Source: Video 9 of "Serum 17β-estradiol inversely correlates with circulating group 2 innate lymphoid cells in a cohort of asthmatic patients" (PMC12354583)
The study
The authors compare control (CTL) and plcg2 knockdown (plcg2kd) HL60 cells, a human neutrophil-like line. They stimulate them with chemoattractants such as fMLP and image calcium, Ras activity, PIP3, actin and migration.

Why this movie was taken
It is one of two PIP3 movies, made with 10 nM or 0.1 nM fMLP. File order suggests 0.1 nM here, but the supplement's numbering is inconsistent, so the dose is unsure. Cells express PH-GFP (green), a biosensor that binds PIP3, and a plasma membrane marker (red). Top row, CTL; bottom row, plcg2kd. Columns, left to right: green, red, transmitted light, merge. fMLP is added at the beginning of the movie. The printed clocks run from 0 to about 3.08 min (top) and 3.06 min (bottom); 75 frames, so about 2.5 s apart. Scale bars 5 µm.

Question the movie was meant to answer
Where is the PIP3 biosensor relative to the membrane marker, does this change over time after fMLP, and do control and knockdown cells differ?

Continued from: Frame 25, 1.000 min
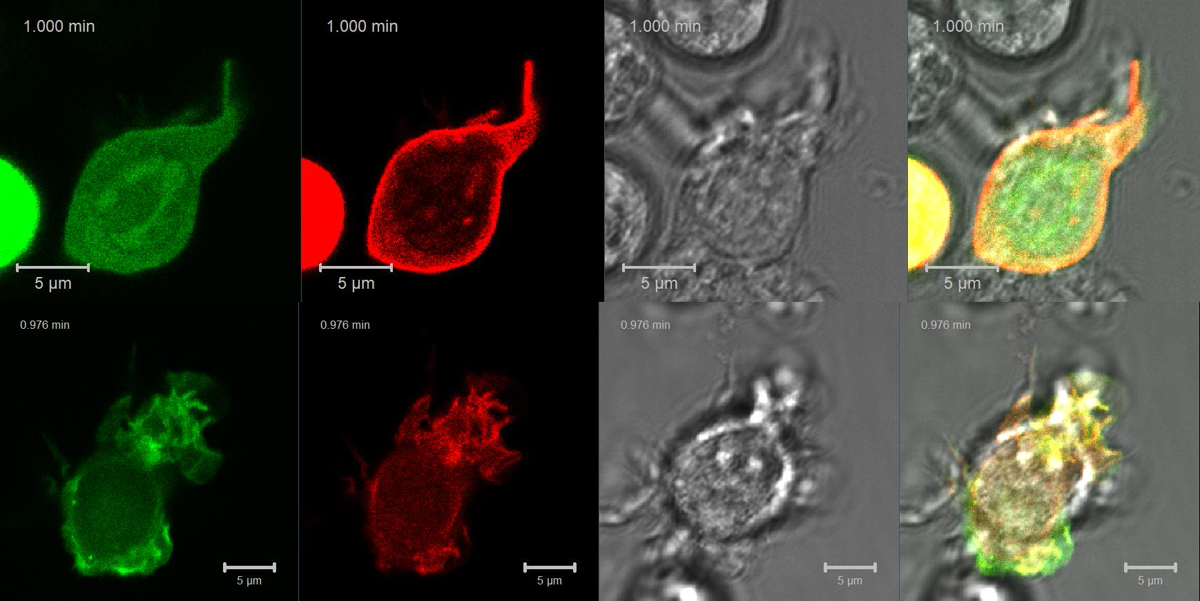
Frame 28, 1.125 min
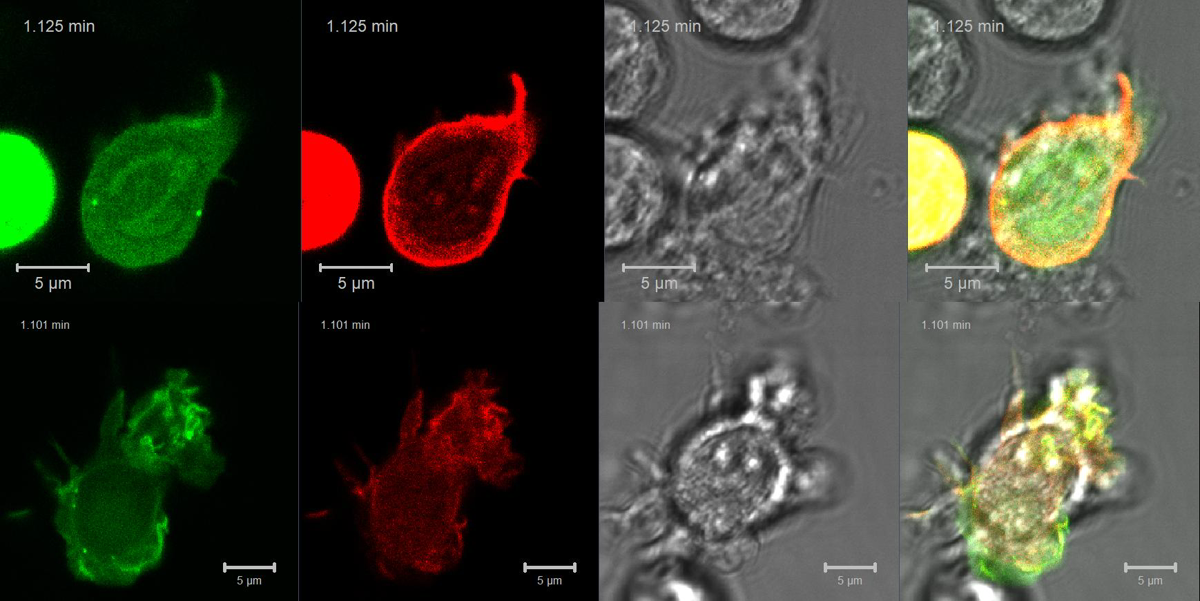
The control cell smooths its outline but still raises no detectable PIP3. Its blunt lower corner rounds off, its upper process curves, and a marker-rich spike appears on the flank below it by 1.125 min, probably a fine actin-supported protrusion or one entering focus. PH-GFP stays in the cytosol and around the nucleus, with no matching rim. Two PH-GFP puncta appear on opposite sides at 1.083 min and persist, one at the edge. The marker does not brighten there, so I still favour vesicles or aggregates over a PIP3 response.

The knockdown cell keeps PIP3 high at its lower pole, where the gathered folds spread into a thinner, wavy rim still richer in PH-GFP than in marker. Its branched upper ruffle contracts into denser curled folds, with PH-GFP brightest along the outer ones; membrane packing still contributes. The tapered flap and side spikes are clearer after a scan disturbance at 1.018 min, so refocusing may explain them. They are relatively marker-rich, suggesting PIP3 is not equally high on every protrusion.

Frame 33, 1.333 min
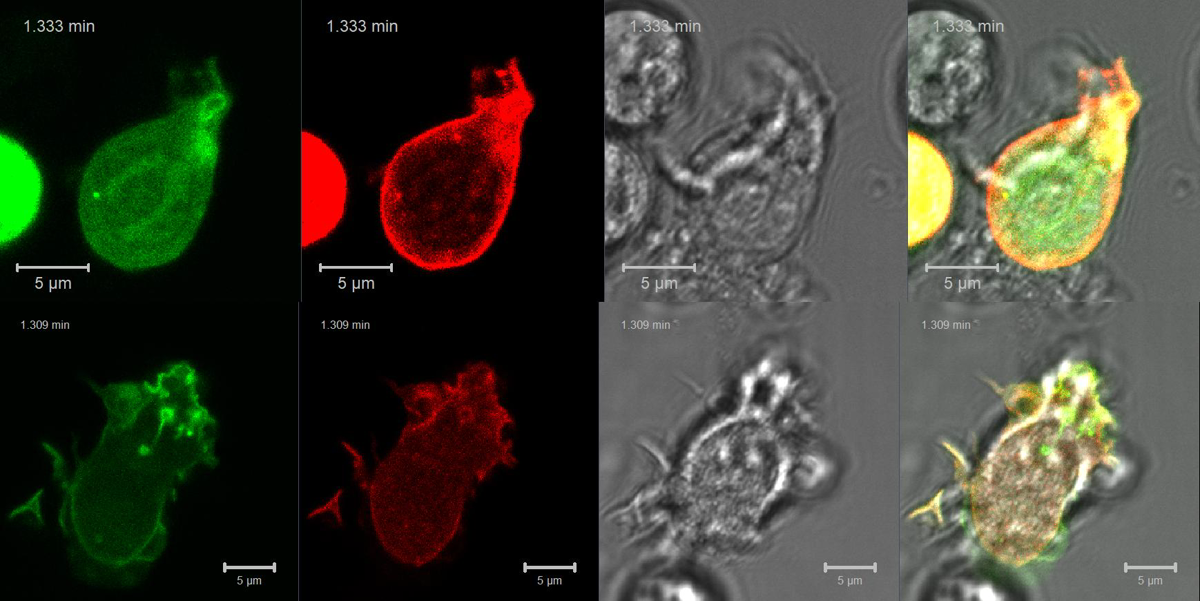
The control cell now shows its first convincing local PH-GFP enrichment. Its upper process shortens to a stub by 1.250 min, where PH-GFP begins to brighten. By 1.292 min the sensor fills a short band in the neck while a thin sheet emerges beyond it, and by 1.333 min it opens into a small loop. This order suggests local PI3K activity at a renewed protrusion, perhaps a ruffle or macropinocytic cup. The marker also thickens there and is nearly saturated, so folded membrane contributes. The outer sheet remains relatively marker-rich, and the rest of the cortex still has no PIP3 rim.

The knockdown cell's PIP3 bias appears to move to its upper ruffle, where PH-GFP gathers into bright puncta and small loops beyond the marker. A sensor-rich spot deeper inside could be a PIP3-bearing vesicle. Its lower rim becomes thin and marker-matched, but this happens in one step between 1.184 and 1.226 min: the interior PH-GFP falls by about a third in the same frame, a bright oval within the cell vanishes, and the transmitted-light body hardly changes. A shift of optical section therefore probably explains most of the apparent loss, and a blurred PH-GFP lobe remains at that pole.

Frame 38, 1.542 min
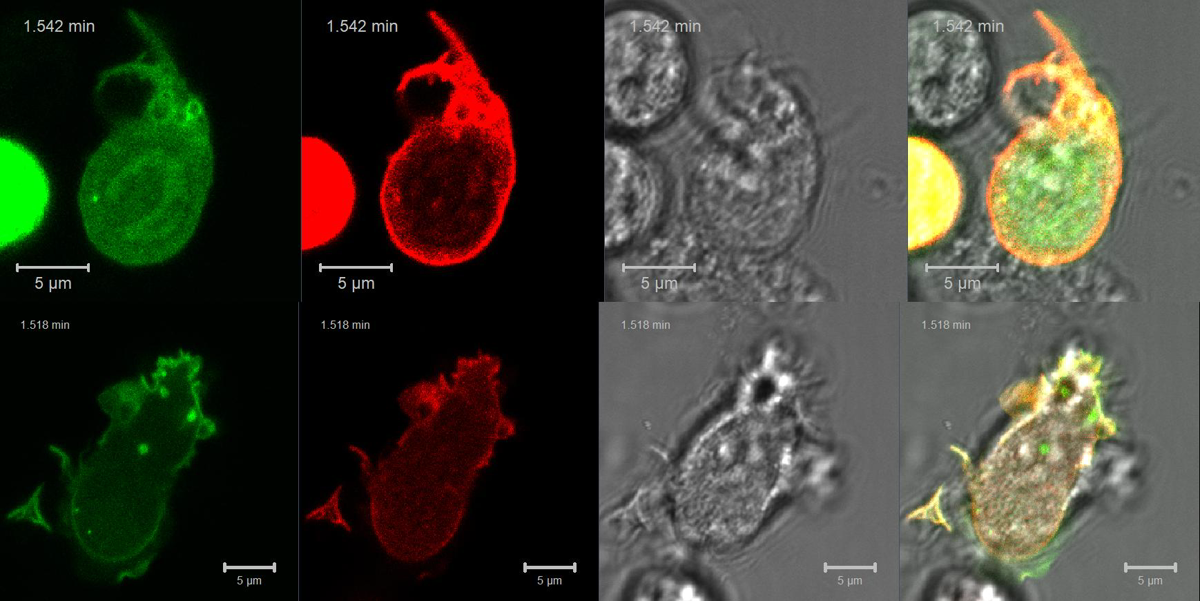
The control cell rapidly extends its renewed upper protrusion, probably by actin assembly. Two short spikes at 1.375 min lengthen stepwise: one stays straight, while the other arcs over and hooks back toward the body by 1.542 min, forming an open cup. Tilting into focus could add to their apparent growth. A small ring rich in both PH-GFP and marker persists in the broadening neck, joined by further marker-lined holes, which strengthens a macropinocytic-cup or vacuole interpretation, though uptake is not shown. PH-GFP is modest on the spikes, which remain marker-rich, and the body cortex still lacks a PIP3 rim.

The knockdown cell condenses its upper ruffle into a shorter, spiky crest. PH-GFP puncta and a small ring give way to one bright patch at the adjacent edge, beyond the marker, perhaps as PIP3-rich folds merge. The deeper sensor-rich spot persists. The lower rim stays thin as its blurred lobe shrinks to a small tail, so the upward PIP3 bias is sustained, but a changed focal plane remains possible.

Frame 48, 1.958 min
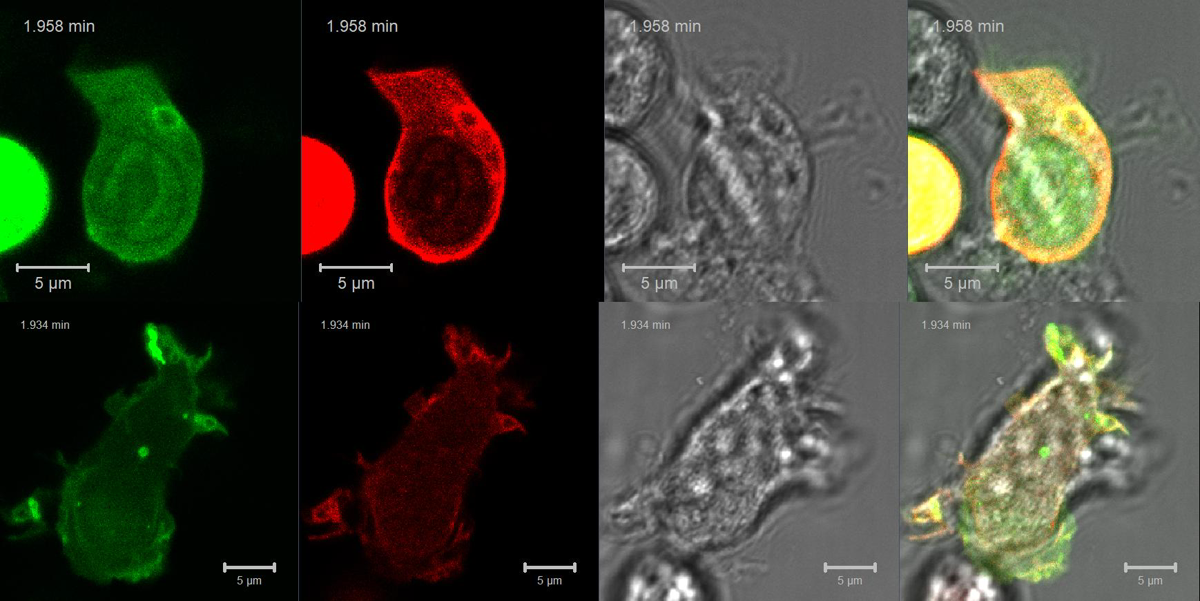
The control cell probably internalises membrane at its neck while its open cup folds down beside it. Two small compartments ringed by PH-GFP and marker are already present at 1.542–1.583 min, while the hooked arm is still open, so they do not arise from its closure. As the arm folds onto the neck and the gap disappears at 1.625 min, PH-GFP around the compartments brightens sharply and stays high to about 1.708 min. They resolve into two round, dark-lumened vacuoles, also visible in transmitted light. By 1.833 min PH-GFP around them is weaker while the marker stays bright, so PIP3 is probably being removed, as it is from macropinocytic vesicles after cup closure in other cells (PMC5813501). One ring remains by 1.958 min. This strengthens macropinocytosis, although no fluid tracer proves uptake. Meanwhile the straight spike thickens, bends and broadens into a sheet without clear PIP3 enrichment, and the body cortex still lacks a rim.

The knockdown cell extends a PH-GFP-rich flap from its upper crest, and from 1.809 min its lower tail spreads into a broad skirt where the sensor far exceeds the marker. The interior PH-GFP brightens again as the skirt becomes widest, so the optical section is probably shifting back to membrane that had been out of view. PIP3 is therefore high at both poles, and my sustained upward bias was probably wrong. The deeper sensor-rich spot persists.

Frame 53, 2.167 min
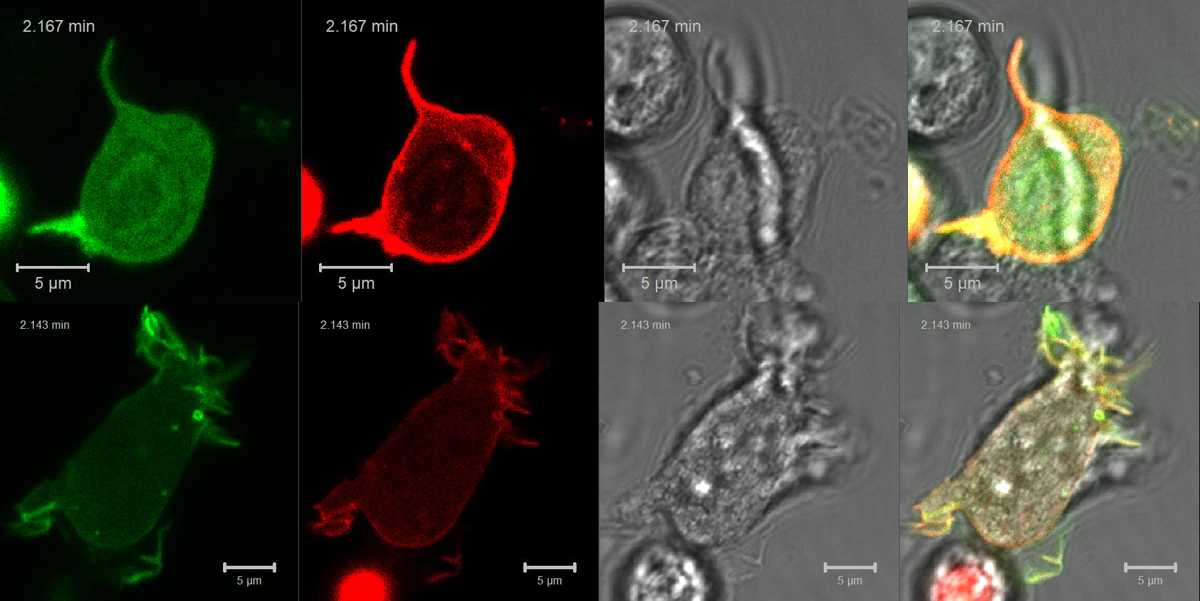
The control cell starts a second PIP3-enriched protrusion at the pole opposite its cup. A PH-GFP-bright bump appears by 2.000 min and lengthens steadily into a spike toward the neighbour, probably through actin assembly. PH-GFP is strongest at its broad base, but the marker is saturated there, so packed membrane contributes; the remaining cortex still lacks a rim. Meanwhile the upper sheet draws in and a thin, marker-rich, sensor-poor filament emerges by 2.167 min, so not every protrusion carries high PIP3. The remaining vacuole brightens in both signals, flattens at the cell edge and vanishes by 2.125 min, by fusion, shrinkage or leaving focus. That rebrightening weakens my claim of PIP3 removal after closure.

In the knockdown cell, a PH-GFP-rich, marker-poor ring appears beside the flank spikes by 2.018 min and persists, probably a PIP3-rich vesicle or cup. The upper bright patch opens into loops. The lower skirt thins to detached-looking strands and the deeper spot disappears as another cell comes into focus, so PIP3 loss there is unproven.

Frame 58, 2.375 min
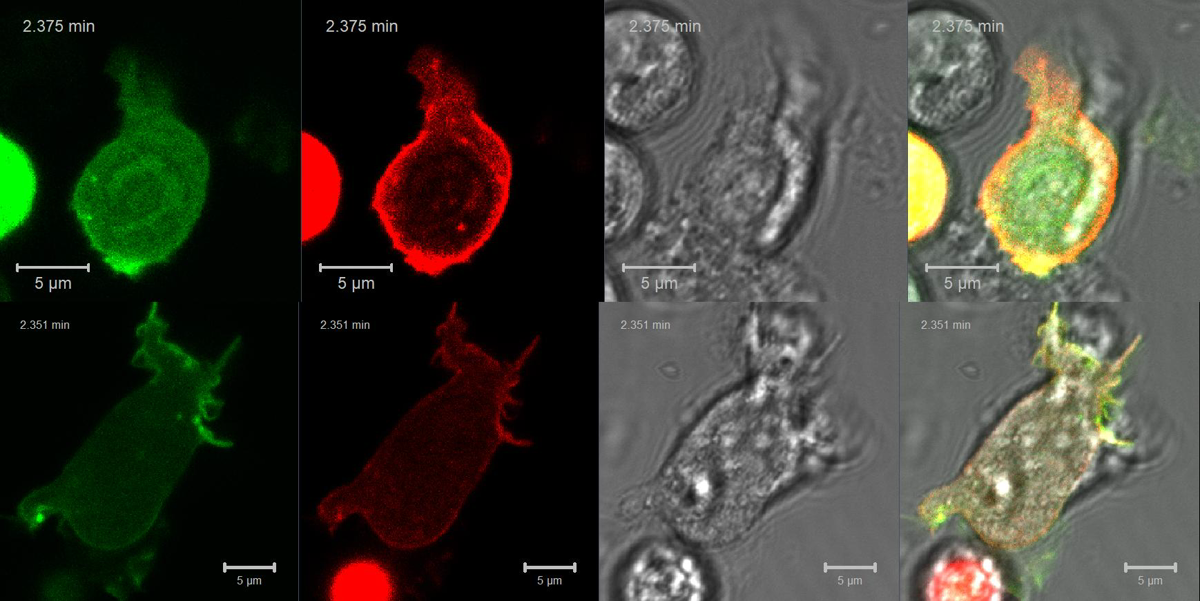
The control cell withdraws its PIP3-enriched spike and shifts PH-GFP enrichment along the same pole. The spike shortens from 2.208 min and is absorbed by 2.333 min, leaving small PH-GFP puncta at its base, perhaps vesicles or collapsed folds. As it goes, a new PH-GFP patch appears on the adjacent lower edge and brightens by 2.375 min. PI3K activity may be moving between short-lived actin-driven protrusions rather than settling into a stable front, but the marker is saturated at the patch, so folded membrane contributes. The upper filament shortens, then gives way to a ragged, marker-rich, sensor-poor sheet by 2.375 min. An enlarging neighbour allows some focus shift. The remaining cortex still lacks a PIP3 rim.

The knockdown cell keeps its cytosol depleted and PIP3 on protrusions at both poles. Its upper loops narrow into a spiky crest, the ring shrinks to a spot and fades into the flank, where a PH-GFP-rich spike stands out, and the lower folds compact around a bright, marker-poor spot. The detached-looking strands blur, probably leaving focus.

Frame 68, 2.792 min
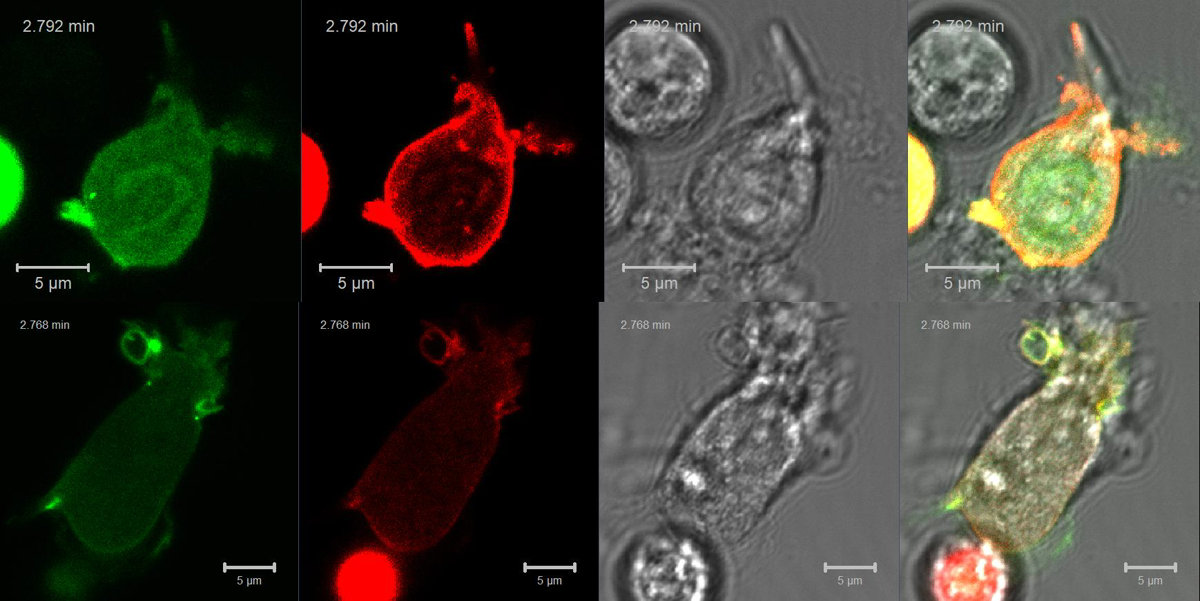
The control cell moves its PIP3-enriched site along the same pole again. The lower PH-GFP patch fades from about 2.6 min and is nearly gone by 2.792 min. Meanwhile a small corner facing the neighbour, visible by 2.583 min with little PH-GFP enrichment, becomes sensor-rich between 2.708 and 2.750 min and grows into a bright knob close to where the earlier spike withdrew. One site thus wanes as the other switches on, which supports short-lived, relocating PI3K activity with local actin assembly, and the corner forms before its strong enrichment. The saturated marker still leaves membrane packing as a contributor. The upper sheet curls into a hook by 2.625 min, then shortens; it stays marker-rich and sensor-poor, as do a thin process above it and lateral fragments that become continuous with the flank, probably partly by entering focus. No cortex-wide rim forms.

The knockdown cell curls its upper crest into a ring by 2.643 min. The ring persists with a bright PH-GFP spot at its base, suggesting a PIP3-rich macropinocytic cup, though closure and uptake are not shown. The flank spikes collapse into a compact hook, and the lower folds narrow to a small tip still much richer in sensor than marker, so PIP3 stays high but confined to smaller sites.

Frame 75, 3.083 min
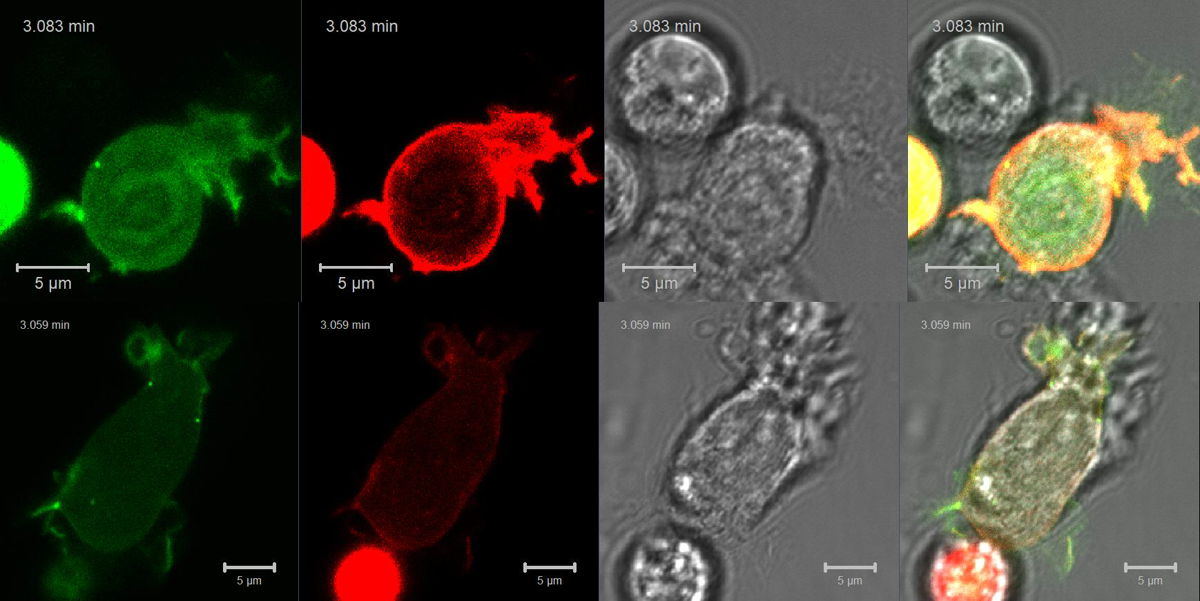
The control cell swaps one protrusion for another without spreading PIP3 around its cortex. Its PH-GFP-rich knob lengthens into a spike that nearly reaches the neighbour by 3.042 min, then thins and shortens. The hook is absorbed and the upper process retracts to a stub in transmitted light too, while the lateral fragments expand stepwise into a broad, branched sheet, probably by actin assembly. PH-GFP there rises only from just below the cytosol's brightness to about 1.2 times it, despite a saturated marker, so large protrusions can form without strong PIP3 enrichment.

The knockdown cell loses much of its local PIP3 signal. Its flank hook shrinks to puncta by 2.934 min, and the bright spot beside its ring then dims sharply between 2.934 and 3.018 min, while the ring itself persists but blurs. Phosphatase activity could explain this, although the blurring favours a focus contribution. The lower tip and nearby curved strands remain sensor-rich.

Overall, the control limits PIP3 to brief, local sites, whereas the knockdown cell starts high and ends with small patches; one cell of each and an uncertain stimulus time limit the comparison.

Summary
Formyl peptide receptors activate PI3Kγ through Gβγ and Ras. PI3Kγ makes membrane PIP3, which promotes actin-driven protrusion until phosphatases remove it, and PLCγ2 can modulate this through calcium and Ras.

The control cell kept PH-GFP in its cytosol and nuclear region: its typical cortex stayed at 1.0–1.2 times the interior throughout, while the marker rim stood about fourfold above. Until about 1.2 min it changed shape without clear PIP3 enrichment. PH-GFP then gathered in its upper neck (1.25–1.33 min), where ringed compartments became dark-lumened vacuoles (1.54–1.96 min). Brief PH-GFP-rich protrusions followed at the opposite pole from 2.0 min, one site waning as the next switched on.

The knockdown cell began with PH-GFP on ruffles and about twofold above the interior around most of its cortex. The thicker rim at 0.25–0.42 min came with a brighter interior, so it probably reflects a changed optical section, not further translocation. The sensor-to-marker ratio at the lower pole was about 1.6–2.6 times that at the upper edge until 1.1 min. Enrichment later occupied folds at both poles and shrank to small sites by 3.06 min. PIP3 turnover may contribute, but abrupt changes at 0.64, 1.23 and 2.02 min came with focus or field shifts.

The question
The movie answers this partly. In the control, the marker outlines the whole cortex while PH-GFP stays mostly cytosolic (0.000–1.000 min). Later PH-GFP enrichment is local and brief (1.333, 1.750, 2.375, 3.083 min), and a saturated marker makes membrane packing hard to exclude. In the companion PIP3 movie a control cell roughly doubles its rim-to-interior ratio within about 0.5 min, so the sensor can report a cortex-wide response; its absence here fits the weaker fMLP dose but does not establish it. In the knockdown, PH-GFP is enriched on ruffles and rim from the start (0.000, 0.393 min), then becomes patchy (0.976, 1.934 min) and sparse (3.059 min). These cells therefore differ, consistent with higher PIP3 after knockdown. However, the knockdown cell in the companion movie starts with PH-GFP spread over its body and gains edge enrichment later, so high starting PIP3 may not be general. The knockdown's marker also loses more than half its interior signal during the movie, probably by bleaching, so late sensor-to-marker comparisons exaggerate PIP3. One cell of each, focus shifts, uncertain dose and stimulus timing prevent any firm claim about basal level, fMLP response or PLCγ2 dependence.

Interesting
First, the control cell expands a broad, branched, marker-rich sheet by 3.083 min with PH-GFP at only about 1.2 times the cytosol. Protrusion may proceed there without strong PIP3 enrichment; in macrophages, blocking PI3K barely altered ruffling but prevented ruffles sealing into macropinosomes (PMC8355319). I am moderately confident, given marker saturation and possible focus change; actin and Rac reporters with ratiometric volume imaging and PI3K inhibition would test it.

Second, PH-GFP-ringed compartments form in the control cell's neck before its hooked arm folds down, brighten as it folds (1.625 min), and lose PH-GFP by 1.833 min while keeping the marker. This suggests macropinocytosis with PIP3 removal. Confidence is moderate, since no tracer shows uptake and a ring rebrightens at 2.000 min; fluorescent dextran with fast three-dimensional imaging would test it, and more cells would show whether knockdown changes its frequency.

Third, the knockdown cell goes from nearly round and about 13 µm long at 0.393 min to about 25 µm long, protrusions included, by 1.934 min, with width staying near 11 µm. It remains elongated as its PIP3 signal shrinks. It might be polarising with persistent rear contractility. Transmitted light shows the elongation too, so refocusing alone is unlikely to explain it, but its cause is unknown; volume imaging with myosin and Rac reporters, timed fMLP delivery and PLCγ2 rescue would test it.

